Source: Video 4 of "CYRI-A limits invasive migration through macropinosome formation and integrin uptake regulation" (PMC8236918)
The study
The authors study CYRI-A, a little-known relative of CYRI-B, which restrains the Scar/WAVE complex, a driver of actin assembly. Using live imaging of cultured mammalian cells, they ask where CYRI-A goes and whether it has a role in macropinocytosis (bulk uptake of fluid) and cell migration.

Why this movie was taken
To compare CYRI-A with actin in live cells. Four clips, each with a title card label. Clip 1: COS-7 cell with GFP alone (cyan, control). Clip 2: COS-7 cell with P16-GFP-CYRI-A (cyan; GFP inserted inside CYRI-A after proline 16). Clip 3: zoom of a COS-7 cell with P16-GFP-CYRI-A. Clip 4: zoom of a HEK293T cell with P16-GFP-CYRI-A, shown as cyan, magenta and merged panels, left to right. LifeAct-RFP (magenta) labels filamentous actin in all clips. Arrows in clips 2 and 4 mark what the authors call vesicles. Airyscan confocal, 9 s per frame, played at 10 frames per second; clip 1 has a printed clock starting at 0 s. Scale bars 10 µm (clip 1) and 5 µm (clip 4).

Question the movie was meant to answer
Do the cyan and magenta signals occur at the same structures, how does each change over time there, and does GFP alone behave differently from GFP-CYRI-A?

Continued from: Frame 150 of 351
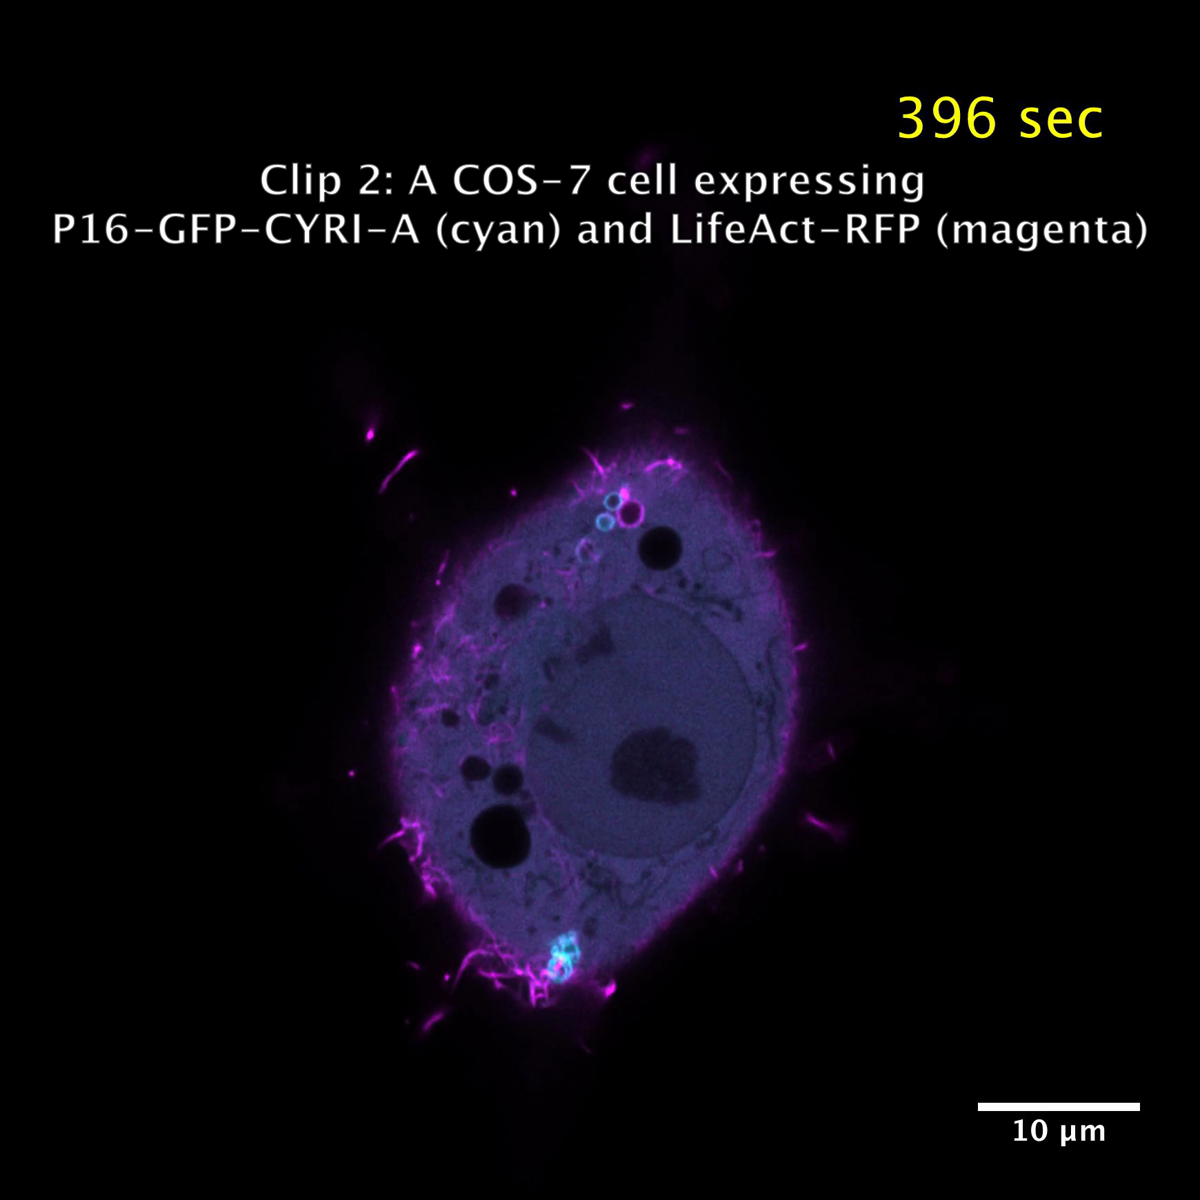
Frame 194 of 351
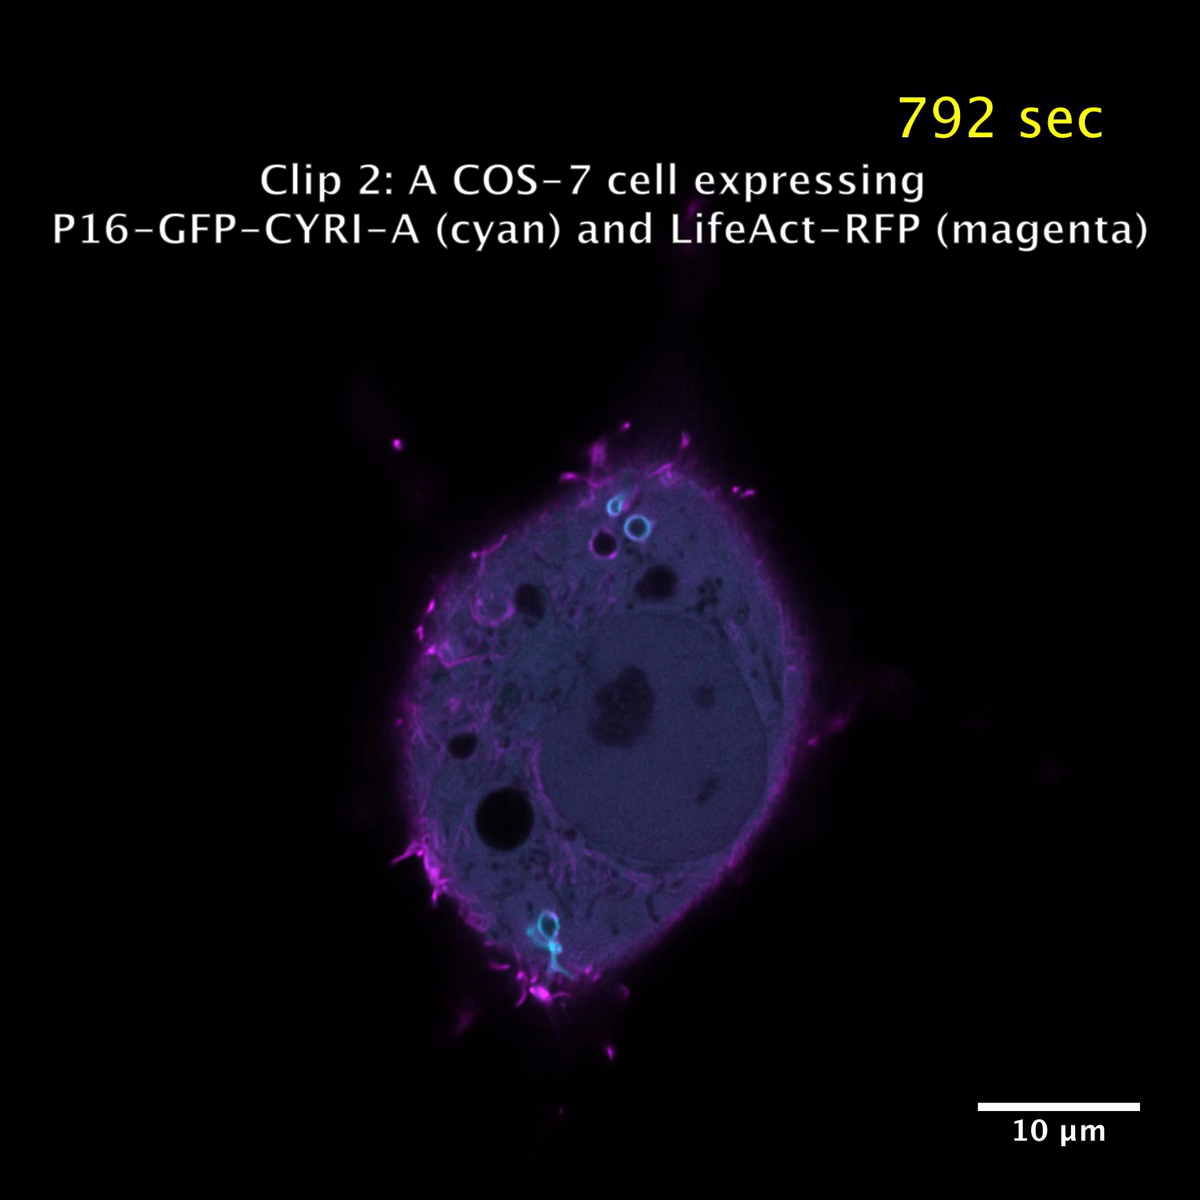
Both vesicles near the upper edge now show the same order, with LifeAct rising before CYRI-A. The right one carries a LifeAct coat without CYRI-A from about 350 s; that coat strengthens to a peak at 504 s, when CYRI-A arrives within about 18 s. LifeAct then drops by roughly 40% relative to the cytoplasm in the next minute and CYRI-A dominates to 792 s, as expected of a brake on Rac1–Scar/WAVE. CYRI-A on this vesicle also pulses about every 36 s while LifeAct hardly follows, so its binding is dynamic rather than a fixed coat.

The left vesicle keeps cycling, with CYRI-A high around 513 s and again at 650–690 s, and absent near 414 s, 630 s and 790 s. LifeAct is more prominent in those gaps, although its swings are smaller now that it has dimmed. The two vesicles differ in timing, so cell-wide bleaching cannot produce the pattern.

At the lower edge, the lobed CYRI-A cluster opens into an elongated ring with tubules by 594 s, compacts by 729 s, and reappears as a ring with a tail toward the ruffles. This looks like one remodelling membrane system, which keeps CYRI-A for minutes without a continuous LifeAct coat. Whether it opens to the surface is unclear.

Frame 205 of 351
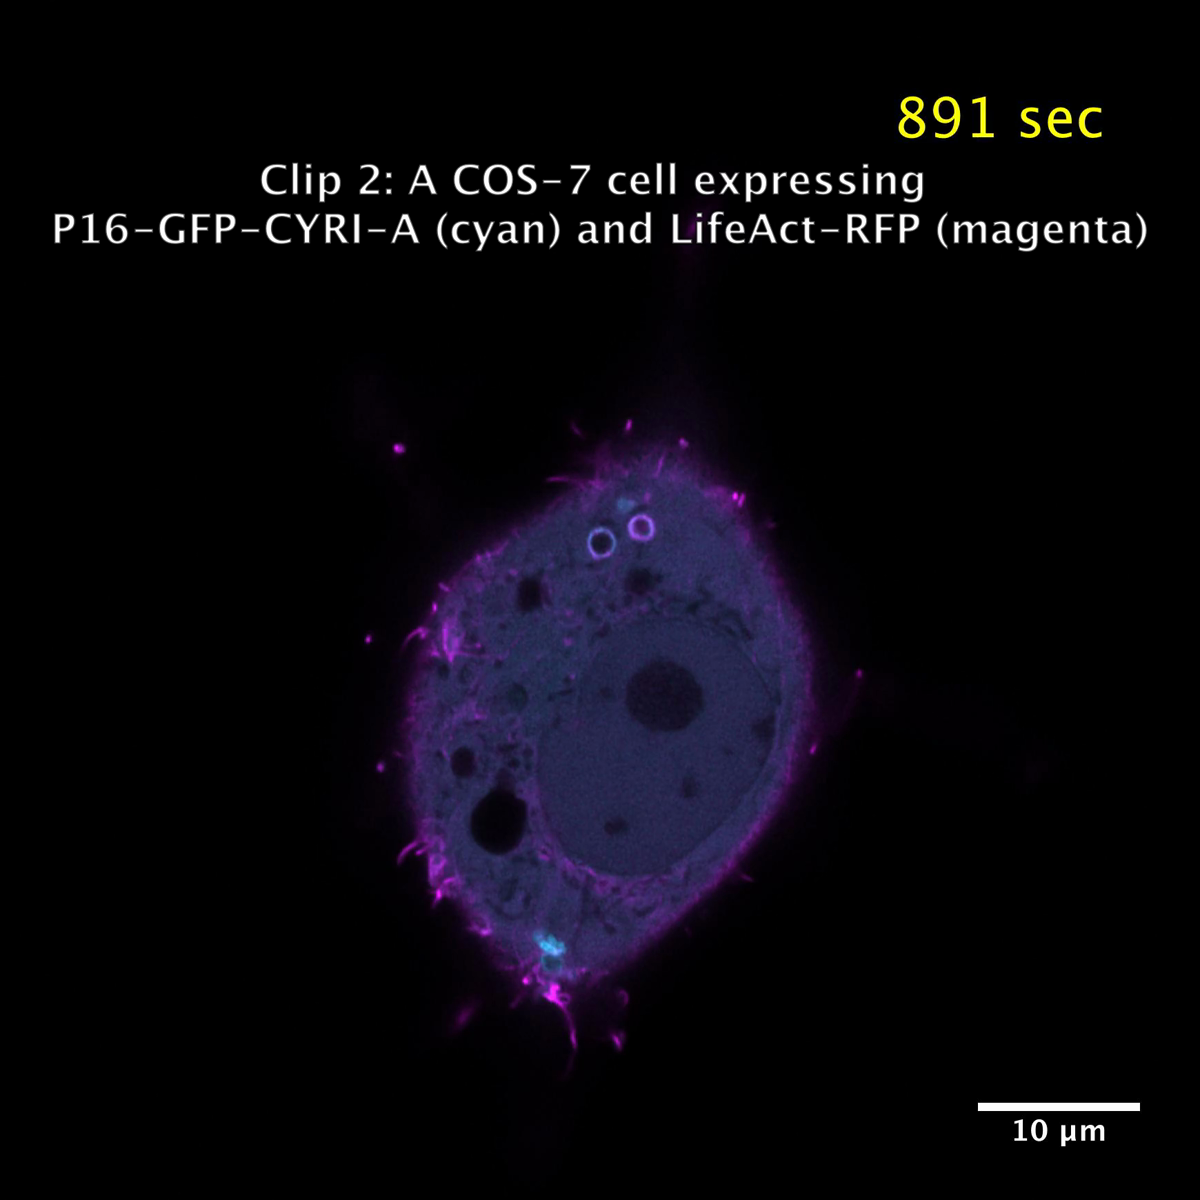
The two vesicles near the upper edge continue to cycle between coats, out of step with each other. On the left one, LifeAct and CYRI-A now rise together between 792 and 810 s; CYRI-A peaks at 837 s and then declines gently, while LifeAct stays high to about 880 s. The right one loses CYRI-A by about 819 s, passes through a faint stage, and steadily regains LifeAct to a bright ring at 891 s, with CYRI-A beginning to return in the last 9–18 s. Both can be followed frame by frame, so swapped places cannot explain the exchange.

Delayed negative feedback fits the right vesicle: Rac1-driven actin assembles, and CYRI-A arrives later. Repeated actin flashes are known on phagosomes (PMC2920849). The left vesicle limits that reading, because strong CYRI-A here does not bring actin down within a minute. That CYRI-A causes the decline elsewhere is still inference.

At the lower edge, the CYRI-A ring gives way by 810 s to branched tubules, which end as a compact cluster beside a LifeAct-rich spike. On the left flank, a loose LifeAct ring without CYRI-A folds and disperses by about 837 s, so actin can disassemble without visible CYRI-A enrichment.

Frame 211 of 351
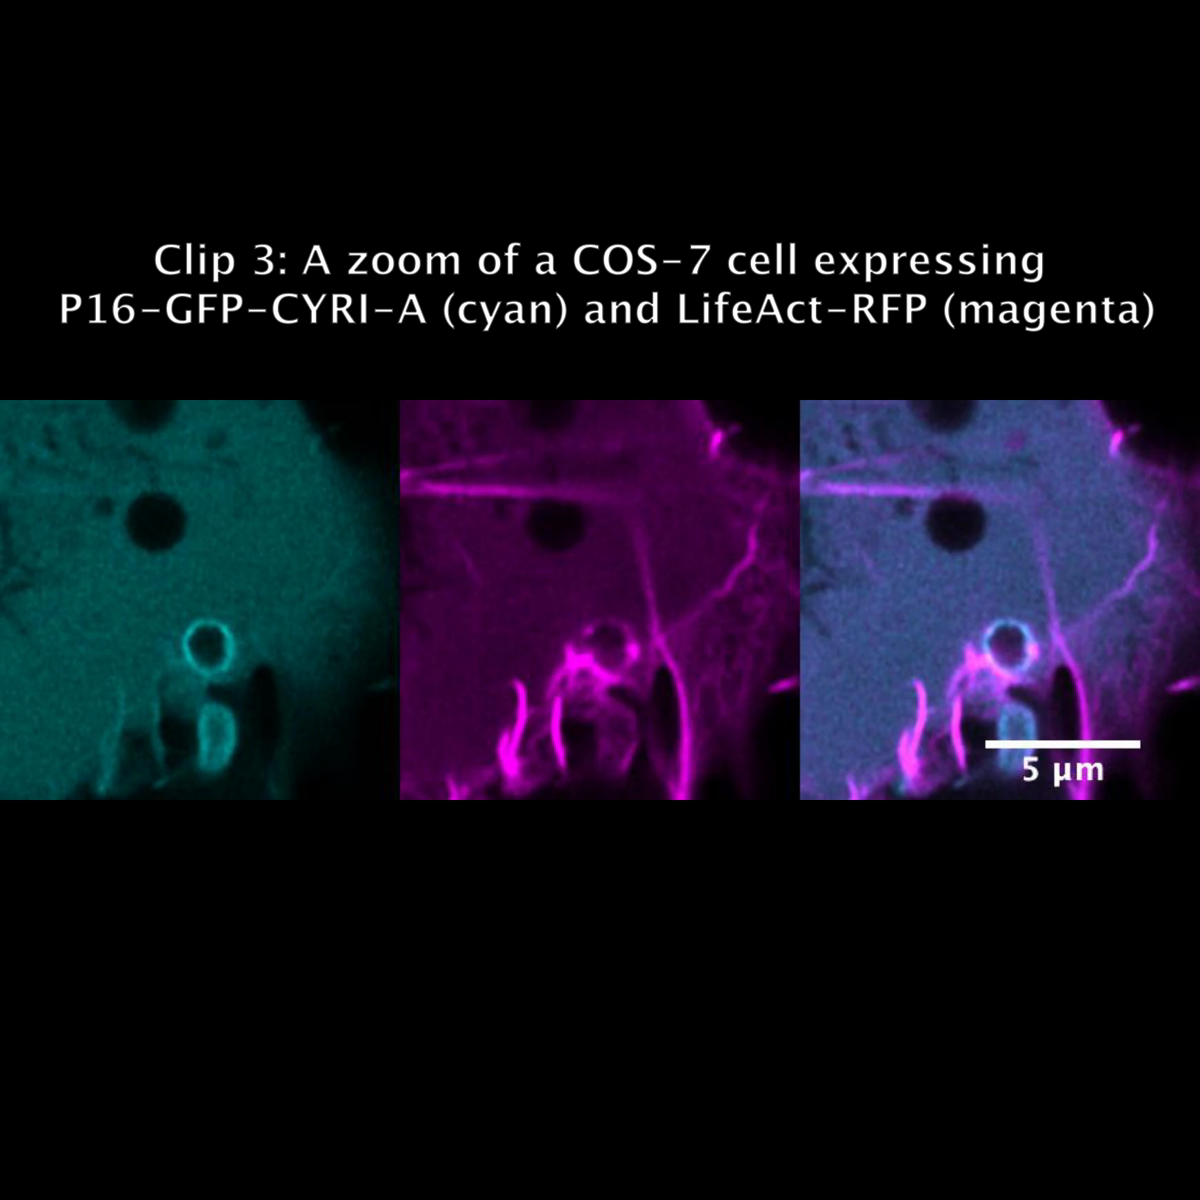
A different COS-7 cell, seen at higher magnification, concentrates CYRI-A on a vesicle at the base of its ruffles, where a macropinosome would be expected to form or enter. CYRI-A coats this roughly 1.6 µm vesicle almost continuously, whereas LifeAct is patchy, strongest where the vesicle meets the actin-rich folds and in a spot on its opposite side. A young macropinosome losing its actin coat while CYRI-A accumulates would fit, but so would a vesicle gaining actin; one frame gives no order.

Nearer the edge, CYRI-A also outlines an oblong compartment with little LifeAct, beside dark gaps that are probably extracellular fluid between ruffles. It could be a forming cup, a tubular compartment or a fold of membrane enclosing cytosol.

CYRI-A does not enrich on the thick actin bundles or the large vacuole beside one of them. Its targeting therefore follows particular membranes, rather than filamentous actin or internal vesicles in general.

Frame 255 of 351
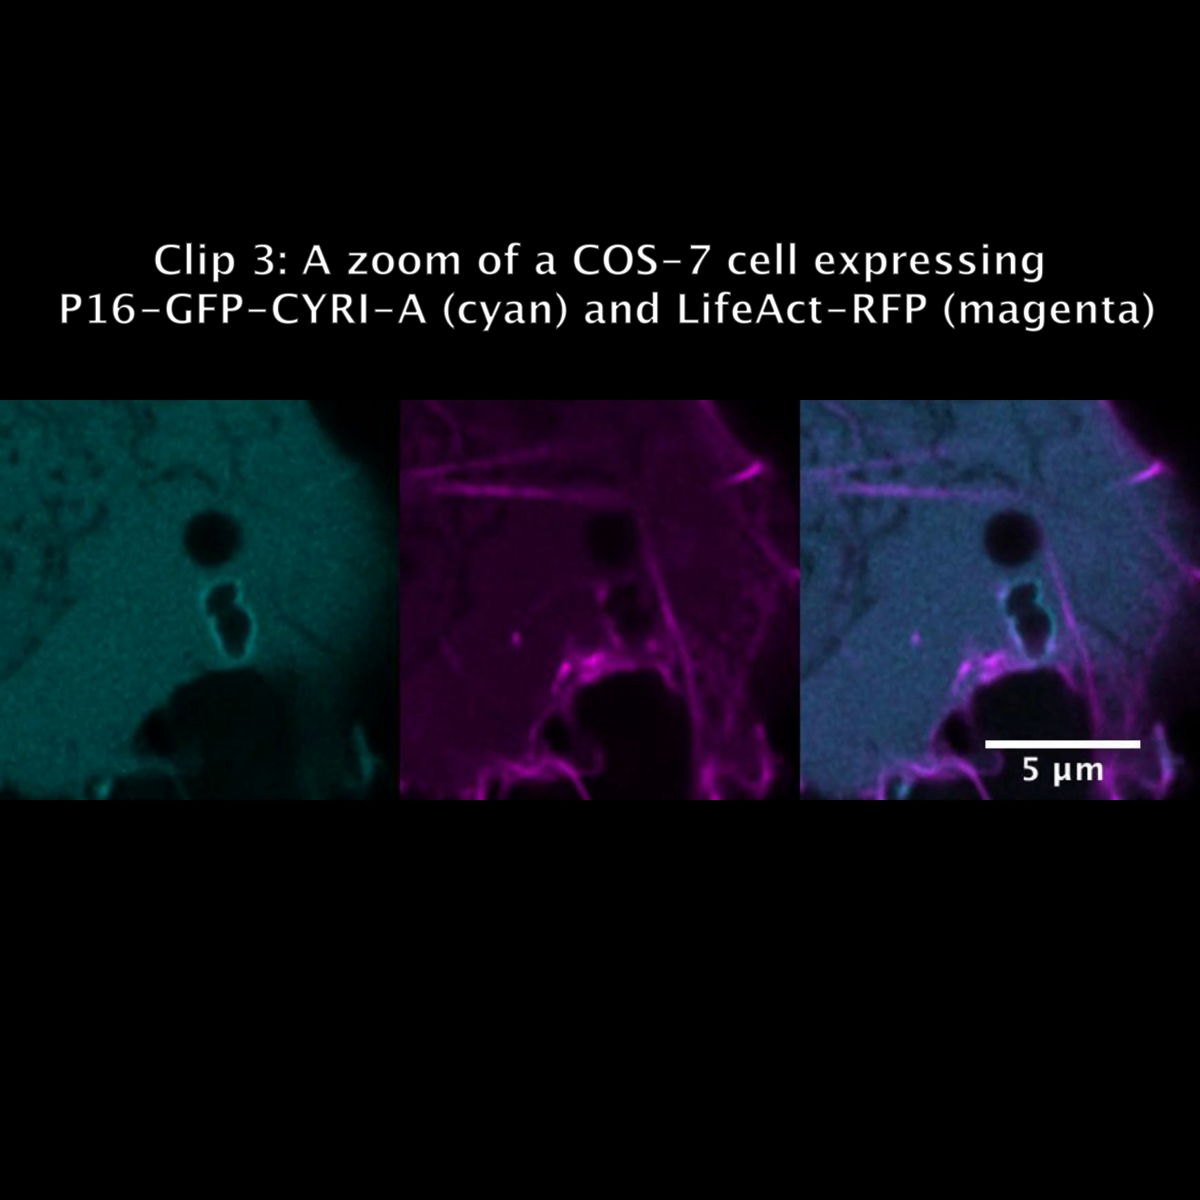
The cell probably takes fluid in here and fuses two young macropinosomes. The oblong CYRI-A compartment near the edge moves inward while the ruffles around it thin and pull back, and it touches the upper vesicle by about 160 s. Its interior also clears into a dark lumen, so my earlier alternative of a cytosol-filled fold looks unlikely, although I see no moment of sealing. The pair stay docked for over 3.5 minutes, then the CYRI-A-lined partition opens between 378 and 387 s and one waisted outline surrounds both lumens, as expected of homotypic fusion.

Before that, CYRI-A leaves and returns while the upper vesicle stays in focus. Its coat fades between 63 and 81 s to a faint rim, LifeAct returns as a ring from 135 s, and CYRI-A comes back strongly by 162 s as LifeAct weakens. The lower compartment dims and recovers at about the same time. A shallower CYRI-A dip near 320 s ends with bright coats on both just before fusion. The sequence of actin, then CYRI-A, therefore recurs in this cell too, and bleaching cannot explain the recoveries.

On the joined compartment CYRI-A is weak within 18 s of the opening. LifeAct stays concentrated at the neighbouring cell edge, and the large vacuole remains uncoated.

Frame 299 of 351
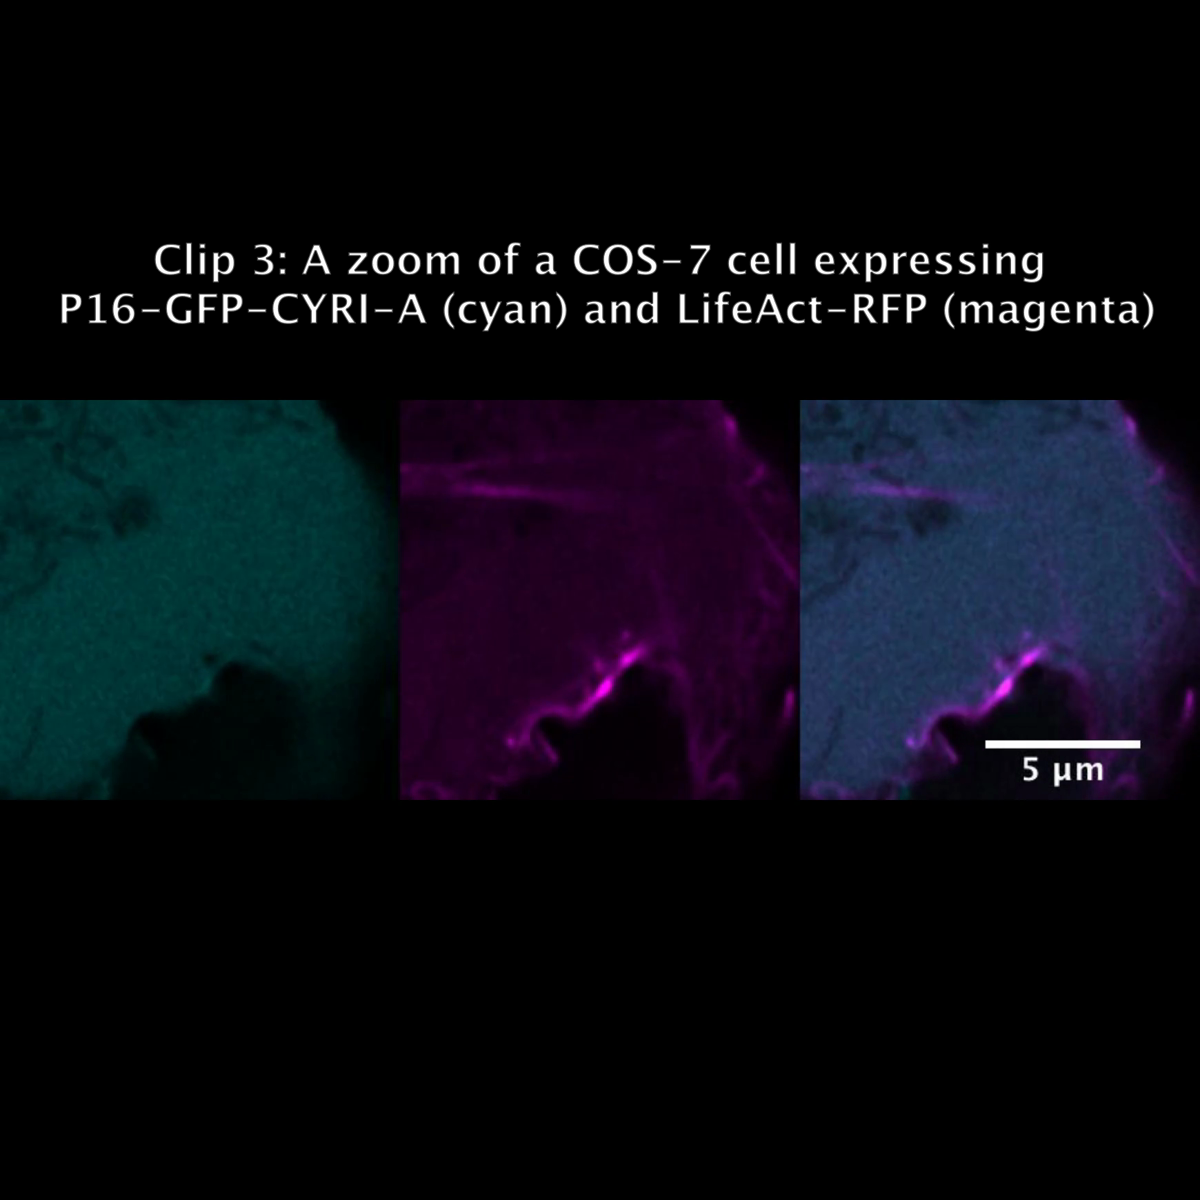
The joined macropinosome sheds CYRI-A almost at once and then matures into a plain vacuole. Its coat is gone by about 405 s, within half a minute of the opening and while the outline is still waisted; the waist then relaxes into an oval with one dark lumen by 459 s, which favours true fusion over overlap. Cytosolic CYRI-A remains, so bleaching cannot explain the loss. LifeAct returns only as brief patches, never as a full coat, so CYRI-A departure does not necessarily restart actin here, unlike the earlier cycles; active Rac1 may already have gone. The oval now resembles its round uncoated neighbour, so such vacuoles could be older macropinosomes past their CYRI-A stage.

Both vacuoles travel side by side further into the cell. The oval drops out of view by 594 s, leaving the round one, which fades near 640 s, is sharp again at about 700 s and is faint at 792 s. It therefore moves through the focal plane rather than shrinking; whether the oval left the plane or merged with it is unclear.

At the edge, ruffle arms narrow around a fluid-filled gap to a small pocket that vanishes by about 720 s, with no CYRI-A-coated vesicle following in this plane. A new LifeAct-rich fold then begins to curl beside it.

